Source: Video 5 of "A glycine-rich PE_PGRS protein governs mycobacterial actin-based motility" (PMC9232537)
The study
M. marinum is a bacterium that polymerizes host actin at its surface inside infected cells. The authors study MirA, a bacterial protein of the glycine-rich PE_PGRS family, in infected cells, in transfected cells and with purified components.

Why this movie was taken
It is a cell-free test of purified MirA, with no bacteria or living cells present. Fluorescent polystyrene beads, 0.5 µm across, were coated with BSA (left panel, control protein) or purified recombinant MirA (right panel) and mixed into Xenopus laevis egg extract supplemented with actin, part of it rhodamine-labelled. The mix was placed between slide and coverslip and imaged by epifluorescence. White spots on black are taken to be the fluorescent beads; the movie's description does not name the channel. Images are 2.5 s apart for 175 s, with the clock at top left in seconds. The sequence plays once, then repeats with object tracking: coloured marks and lines are manual tracks added by the authors, and no meaning is given for the different colours. Scale bar 30 µm, according to the description.

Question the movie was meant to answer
How do beads with each coating behave in the extract over time, and do the two panels differ?

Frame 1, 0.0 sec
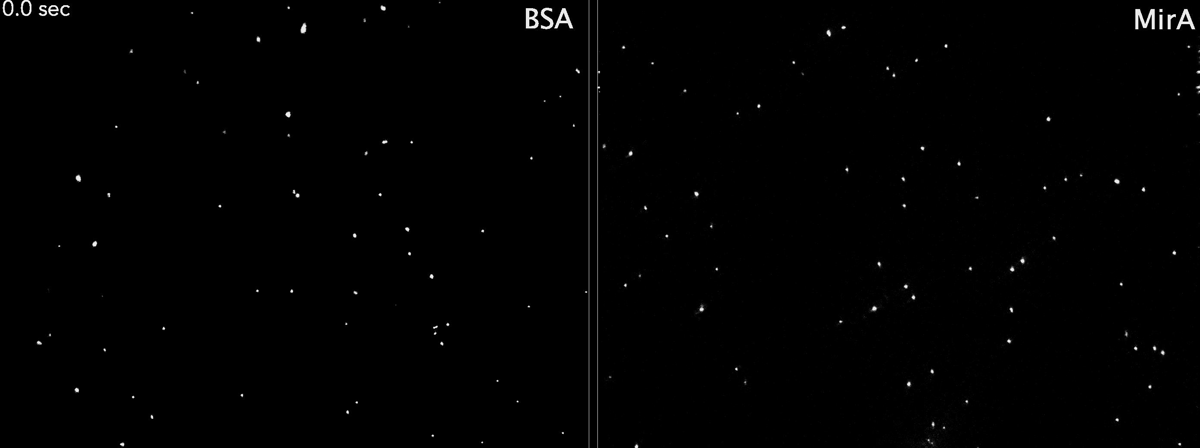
The egg extract is cytoplasm without cells: it keeps the frog egg's soluble actin machinery, normally including ATP, profilin, capping protein, cofilin, the Arp2/3 complex and its activator N-WASP, here topped up with extra actin. In other work, Shigella IcsA recruits N-WASP, whereas Listeria ActA engages Arp2/3 directly. Either way, branched filaments grow against the surface, and once the network breaks symmetry it can push a bacterium or bead forward on a comet tail. Living M. marinum also builds actin tails, but many bacterial factors could contribute. Purified MirA on an inert bead asks whether this one protein is enough to turn host machinery into propulsion. BSA controls for adsorbed protein, Brownian motion and flow under the coverslip.

At clock zero both populations are dispersed at broadly similar density, mostly as single compact spots; the larger, brighter ones are probably small clusters. No MirA bead in the close-up carries an obvious tail. That does not exclude actin assembly, because the signal is probably bead fluorescence, leaving rhodamine-actin unseen. A still frame cannot show motion either. The test will be whether individual MirA beads travel persistently in different directions while BSA beads only jitter or drift together.

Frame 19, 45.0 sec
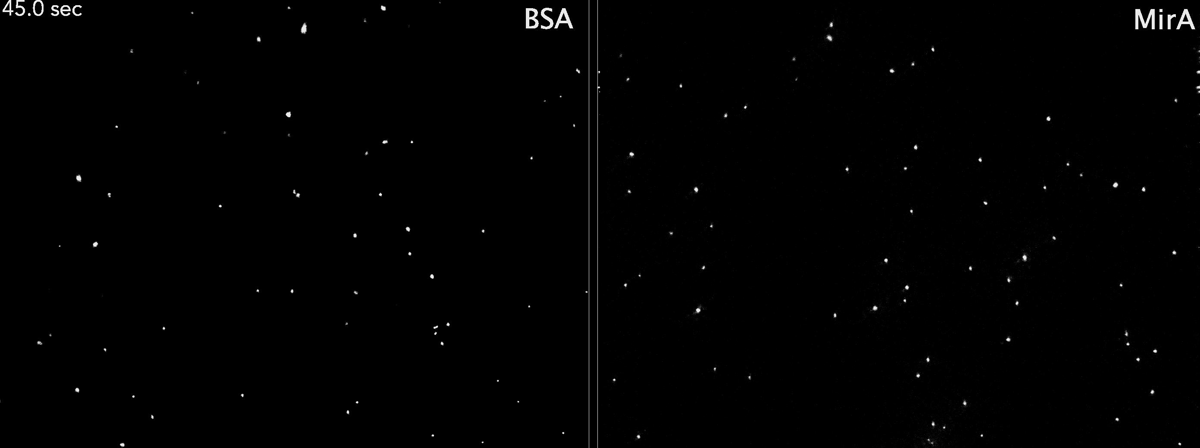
MirA-coated beads are moving one by one from the first seconds, so this surface already gives beads a freedom in the extract that BSA does not. By 45 s the typical mobile bead lies about three bead-image widths from its start, and headings differ between neighbours. In the close-up one bead travels sideways after a delay, another curves away from its larger neighbour, and a third shifts early and then nearly stops. Stage drift would also carry the fixed MirA beads, and a current would carry mobile neighbours together; only a slight common drift, about one bead width, is present.

BSA beads hold their positions to within a fraction of a bead width, so they are probably stuck to glass or held in a gel-like extract, and show nothing about how far a free bead would wander.

Uneven, curving paths could come from actin networks that push, stall and restart. A free bead of this size would also take such paths by Brownian motion: headings carry over very little from one 2.5 s step to the next, and no tail is visible.

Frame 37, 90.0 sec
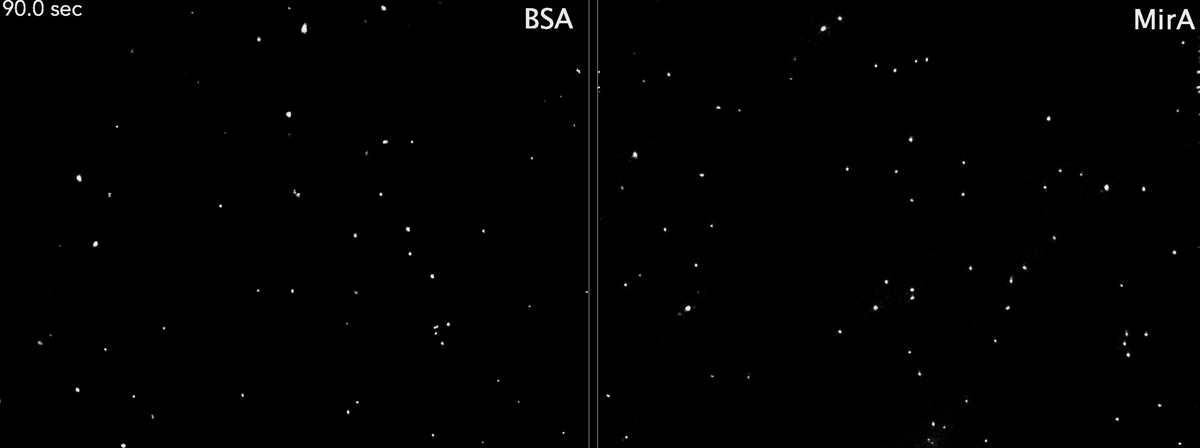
MirA-coated beads go on wandering individually at the same pace as in the first 45 s. In the close-up, a bead low in the group creeps sideways through most of the interval, another leaves its starting place and later veers, and a third wavers back over old ground before running sideways for several bead widths in the last 10 s or so. Each could be a lopsided actin network pushing, but among dozens of beads taking random steps a few will hold a heading this long by chance, and for the mobile beads together one step barely predicts the next. Another bead approaches its neighbour and then nearly retraces its path.

One mobile bead above the group does something different: it stops at about 67 s and stays within roughly a bead width while its neighbours keep moving. It was probably captured by the glass or by fibrous material in the extract, with a little play left in the tether. Sticking can therefore happen during the recording, which may explain some of the MirA beads that were fixed from the start.

BSA beads still do not move. MirA makes beads mobile, but this contrast does not show that actin is pushing them.

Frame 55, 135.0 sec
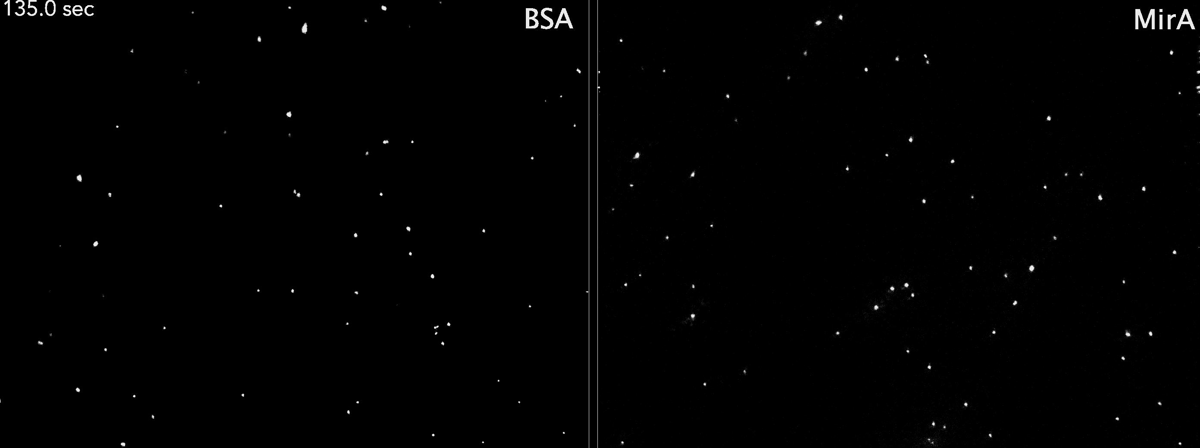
MirA-coated beads remain mobile as individuals, and several now switch between moving and being held. Near the top of the field a bead that had stayed within about a bead width since roughly 10 s starts wandering at about 97 s, and another held for about half a minute lets go at about 110 s. A third, mobile until then, comes to rest at about 95 s. Breaking and making of weak attachments to the glass or extract would produce such switches; an actin network that becomes lopsided could also free a bead.

In the close-up, two upper beads move sideways toward each other during the first 15-20 s, then barely progress, while a large bead creeps in a third direction for 20-30 s before slowing. A touching pair separates, and one bead of a trio closes on its neighbour until they cannot be told apart, which may be contact or overlap in depth.

These spells need no special motor. A free 0.5 µm bead should diffuse several micrometres in 45 s in egg extract, judging from 100 nm beads (PMC10923802). The BSA beads still hold place.

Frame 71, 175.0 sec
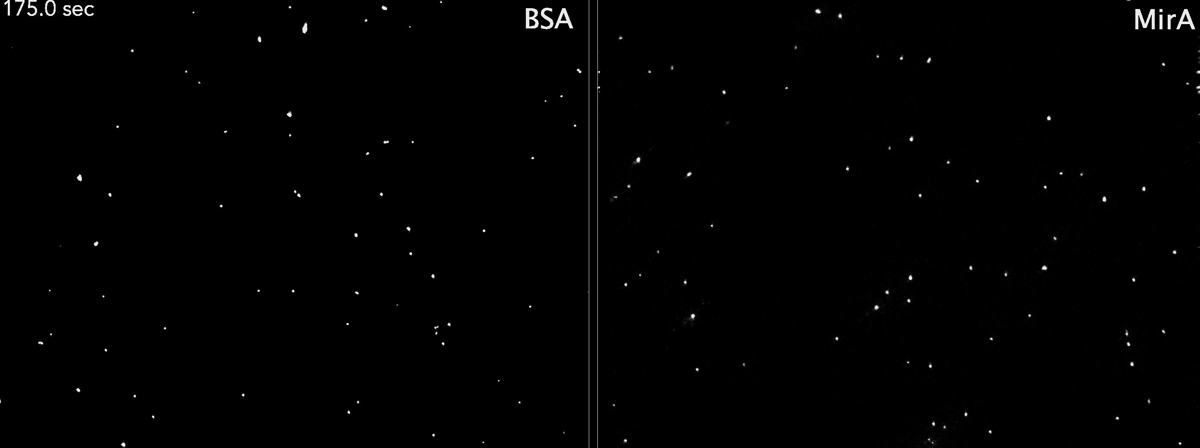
MirA-coated beads are still wandering at their original pace at 175 s, so whatever frees them does not run down during the recording. In the close-up, the large central bead creeps the same way with small wavers until the last frame, the bead below it moves obliquely away for about 25 s and then slows, and the smaller neighbour of the large bead only loops around its place. The large bead's creep looks like pushing, but across the field the brighter particles, probably clusters, take smaller steps than the dim ones, as Brownian motion predicts.

One bead leaves its fixed partner, swings outward, then comes partway back, and a close pair parts near the end. Mobile MirA beads flicker in brightness about five times more than fixed ones, so they probably move in depth too, free of the glass.

BSA beads hold place to 175 s. MirA therefore makes most beads mobile throughout, but the mobile beads' net distances are no larger than random steps of the same size would give. Short-lived actin pushing remains possible; attributing the motion to actin needs visible tails or actin inhibition.

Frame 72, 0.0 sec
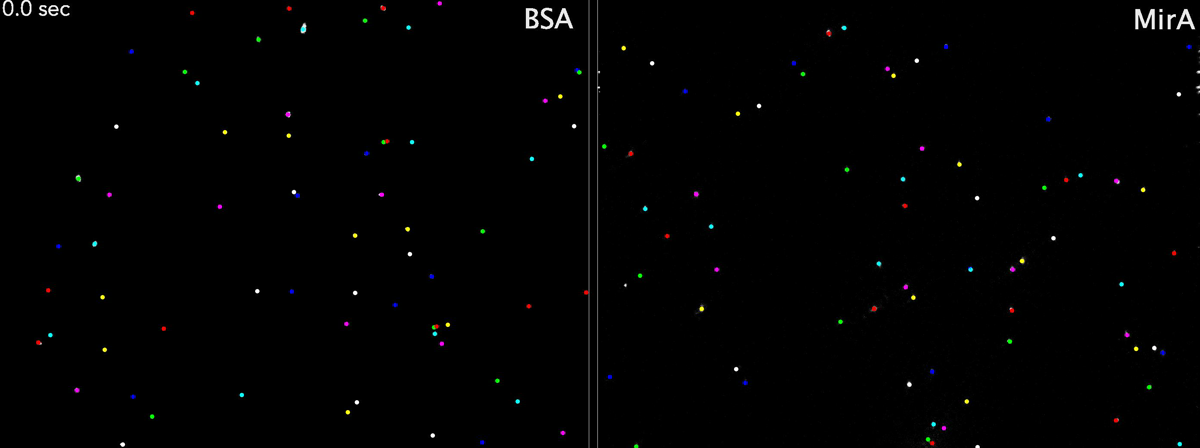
The clock has returned to zero because the recording is replaying with tracking marks, so the beads did not jump back and no new biology happens here. The restart does allow a direct comparison of start with finish. BSA beads sit where they will still be at 175 s, so the control surface gives essentially no net displacement in this extract. MirA beads split into two groups: several occupy the same places at both times, while others between them end many bead widths from any starting position, displaced in different directions. Coating alone therefore does not guarantee movement; attachment to glass or patchy MirA activity could hold some beads back.

The authors have marked nearly every bead, fixed ones included, so the comparison is not limited to chosen movers. Net distance still cannot separate actin pushing from diffusion. The coming tracks can: propulsion should give long, directed paths, whereas diffusion should give tangled ones.

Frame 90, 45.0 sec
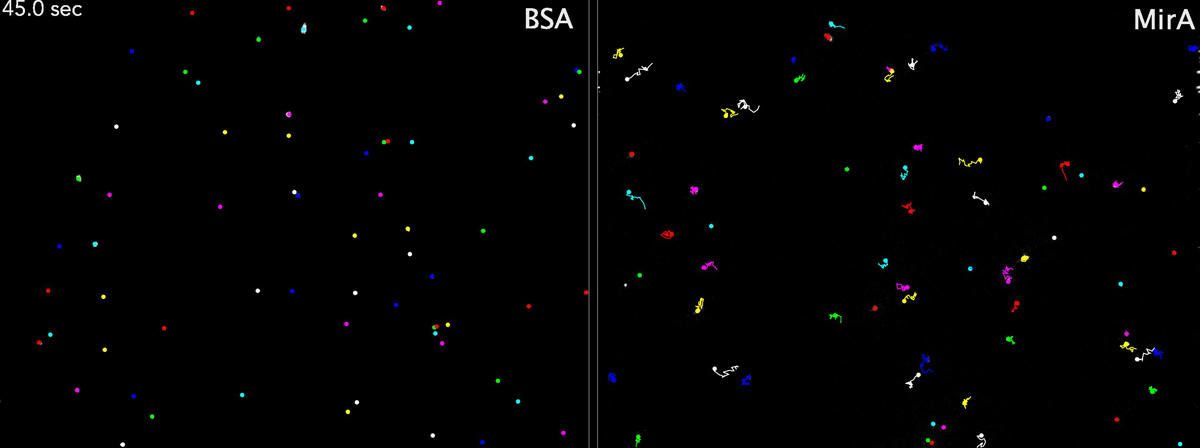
MirA beads wander independently, and their tracks show little of the sustained gliding expected from a stable actin comet tail. One makes a nearly straight run in the first 7.5 s, then turns and slows; another curves away within about 15 s and then lingers; a third hardly leaves its place until a run in the last 7.5 s. Actin networks that push, rupture and rebuild could do this, but chance steps by a diffusing bead would look similar. Taken together, the mobile beads favour chance: their mean squared displacement grows in proportion to time, whereas sustained pushing would make it grow faster.

Many tracks are knots around the starting point, as Brownian wandering or a loose tether would leave. Mobile neighbours do not share headings, so a common current cannot explain the motion.

Several MirA beads between the movers have no visible track, and BSA beads show essentially none. The BSA beads are probably immobilised, so the contrast might reflect attachment to glass as well as any actin assembly.

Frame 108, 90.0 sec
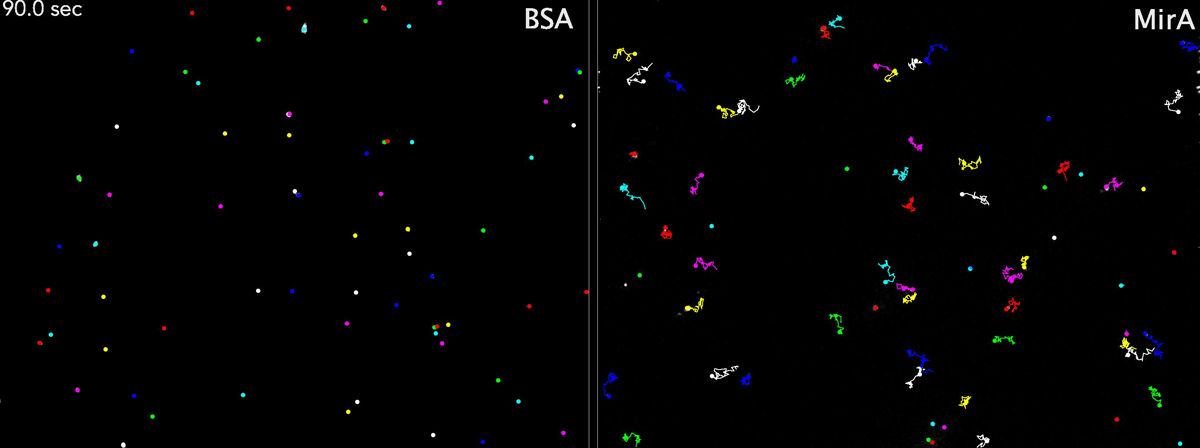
MirA beads mostly double back or change heading over this interval, so they keep moving without gaining much distance. Their tracks thicken into knots more than they lengthen. One bead retreats along its earlier path, then runs past its starting point in the last 10 s or so; another swings sideways by about 67 s and turns back; a third creeps sideways with wavers for most of the interval.

Tail-driven movement looks different. In other work, beads that break out of their actin shell keep their direction, moving smoothly or in pulses (PMC2738636), and in a companion recording of a larger, 1 µm MirA bead with a visible actin tail, net distance is about 95% of path length. The reversals here suit diffusion or a loose tether better, though short-lived networks rebuilding on different sides are possible.

Two beads change state. One that had hardly moved begins to travel near the start of the interval, then is held again from about 75 s; another stops at about 67 s and stays put. Attachment to glass or extract is therefore probably reversible for some MirA beads. Most trackless MirA beads and the BSA beads still do not move.

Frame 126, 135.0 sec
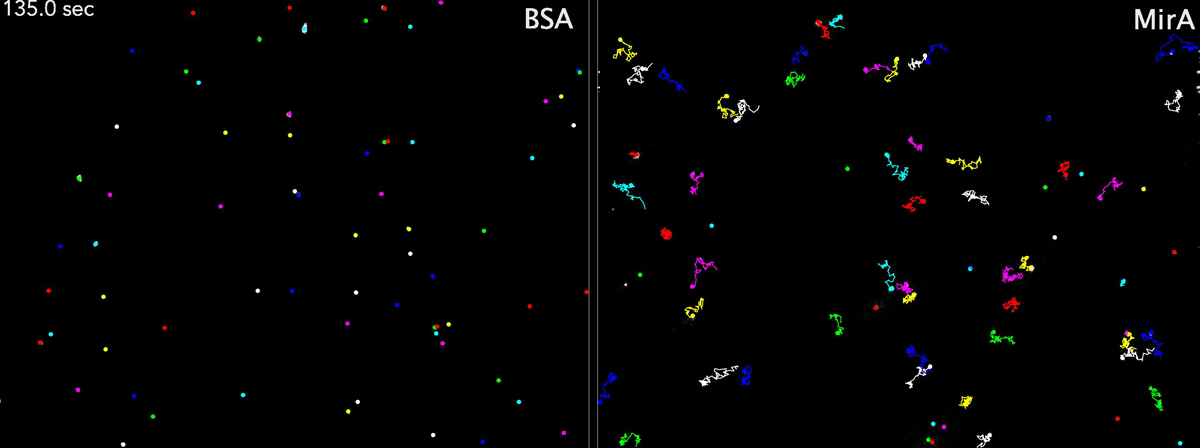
MirA beads still mostly wander around places they have already explored, though a few make clearer excursions. In the close-up, one bead travels obliquely in nearly one direction until about 112 s, then hovers at the end of that path. Elsewhere, a bead beside the field's edge moves well inward by about 120 s, then turns partway back. Runs like these could come from an actin network that stays lopsided for some 20 s and then ruptures, tethers or becomes balanced. But random steps among dozens of beads produce runs as straight as these, and most neighbours simply thicken their knots.

Other beads change their attachment. One that had been almost trackless shifts about a bead width by 112 s and then wavers in place, as if its tether were yielding. Two that had been confined to a spot start new tracks, at about 97 and 110 s, while another bead comes to rest at about 95 s. MirA beads thus pass in both directions between held and mobile states, which fits weak, reversible contacts with glass or extract.

Other MirA beads, and the BSA beads, still gain no visible track, so stage drift remains excluded.

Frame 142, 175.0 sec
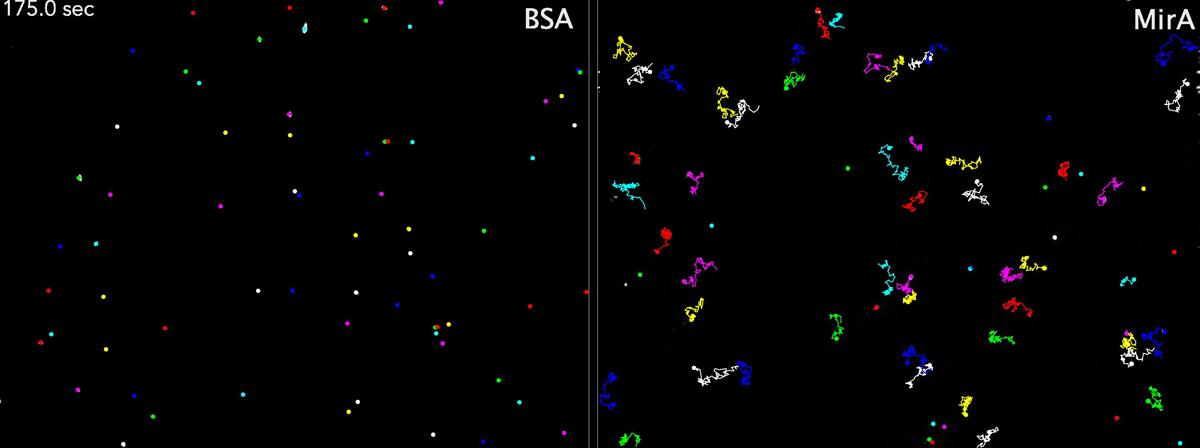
MirA beads finish as they began, wandering individually with no gain in pace or direction, so propulsion is possible but not demonstrated. In the close-up, one bead leaves its knot obliquely until about 162 s, then slows; another moves outward by about 162 s and turns. The bead that had only wavered after its earlier small shift now steps about three bead widths sideways, mostly after 155 s. Elsewhere, a bead confined to a compact knot for over 150 s breaks out by 167.5 s and stops nearby. Such late escapes could mean a tether giving way, or an actin network finally becoming lopsided.

Two beads loop partway back, and most tracks stay folded near their origin. Over the full 175 s, mean squared displacement of the mobile beads grows in step with time, as free diffusion predicts, and signal behind a moving bead is no stronger than signal ahead of it.

BSA beads still make essentially no tracks. MirA's surface clearly changes bead mobility here, and reduced attachment to glass or extract is the simplest reading of these tracks; freely moving BSA beads, visible actin and an actin inhibitor would separate it from actin assembly.

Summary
Egg extract supplies cytoplasmic actin machinery without cells, so the movie asks whether purified MirA alone can make a bead move. In other work, bacterial proteins such as ActA recruit actin nucleators, and a network growing on one side pushes the cargo.

At 0 s both bead populations lie dispersed as single beads, probably with some clusters. MirA beads move from the first seconds, and by 45 s many have left their places in different directions while others stay fixed. Mobile neighbours do not move together, so a shared current explains no more than a slight early drift. The pace then stays constant to 175 s. Tracks turn, reverse and mostly fold near their origins, with occasional longer excursions. A few MirA beads stop or start during the recording. BSA beads make essentially no tracks at any time.

The mobile MirA beads behave, as a population, like freely diffusing particles: mean squared displacement grows in proportion to time, headings are almost forgotten from one 2.5 s step to the next, and the longest net distances are those expected from random steps. Neither actin nor a comet tail is visible. Short-lived actin pushing that reorients within seconds could hide in such motion.

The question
BSA beads stay in place for 175 s, whereas most MirA beads move individually by several to many bead widths and a minority stay fixed. The movie answers clearly that the panels differ. The raw frames at 0 and 90 s show it directly, and the tracked frames at 90 and 175 s show it best: single points for BSA, tangled or extended paths for MirA.

It answers only partly what MirA does. MirA can drive propulsion: in a companion recording from the same study, a larger, 1 µm MirA bead runs nearly straight on a rhodamine-actin tail. The tracks here lack that signature; if even a tenth of the beads held their headings for about 20 s, it should have shown. The control does not show free Brownian motion, because BSA beads are probably immobilised. MirA could assemble actin, prevent sticking, or both. One field per coating also leaves reproducibility untested.

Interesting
1. MirA beads form mobile and fixed groups, with roughly a quarter making little or no track by 175 s. Uneven coating, glass attachment or unbroken symmetric actin shells could explain this. The split is clear, its cause unknown. Labelling MirA and imaging rhodamine-actin on the same beads would test it.

2. A few MirA beads switch state. One stops at about 67 s and another at about 95 s; one long-held bead is freed at about 97 s, and another loosens gradually before travelling after 155 s. Reversible tethering is the simplest explanation, though delayed symmetry breaking could also free a bead. I am confident of the switches, not the mechanism. High-speed actin imaging during release, with and without Arp2/3 inhibition, would distinguish them.

3. Bright MirA particles, probably clusters, move too, but in smaller steps than dim ones. That is the trend expected for diffusion, although larger cargo might also be harder to push. Brightness is only a proxy for size. Comparing displacement against particle size with freely moving BSA beads, and with latrunculin-treated extract, would test it.

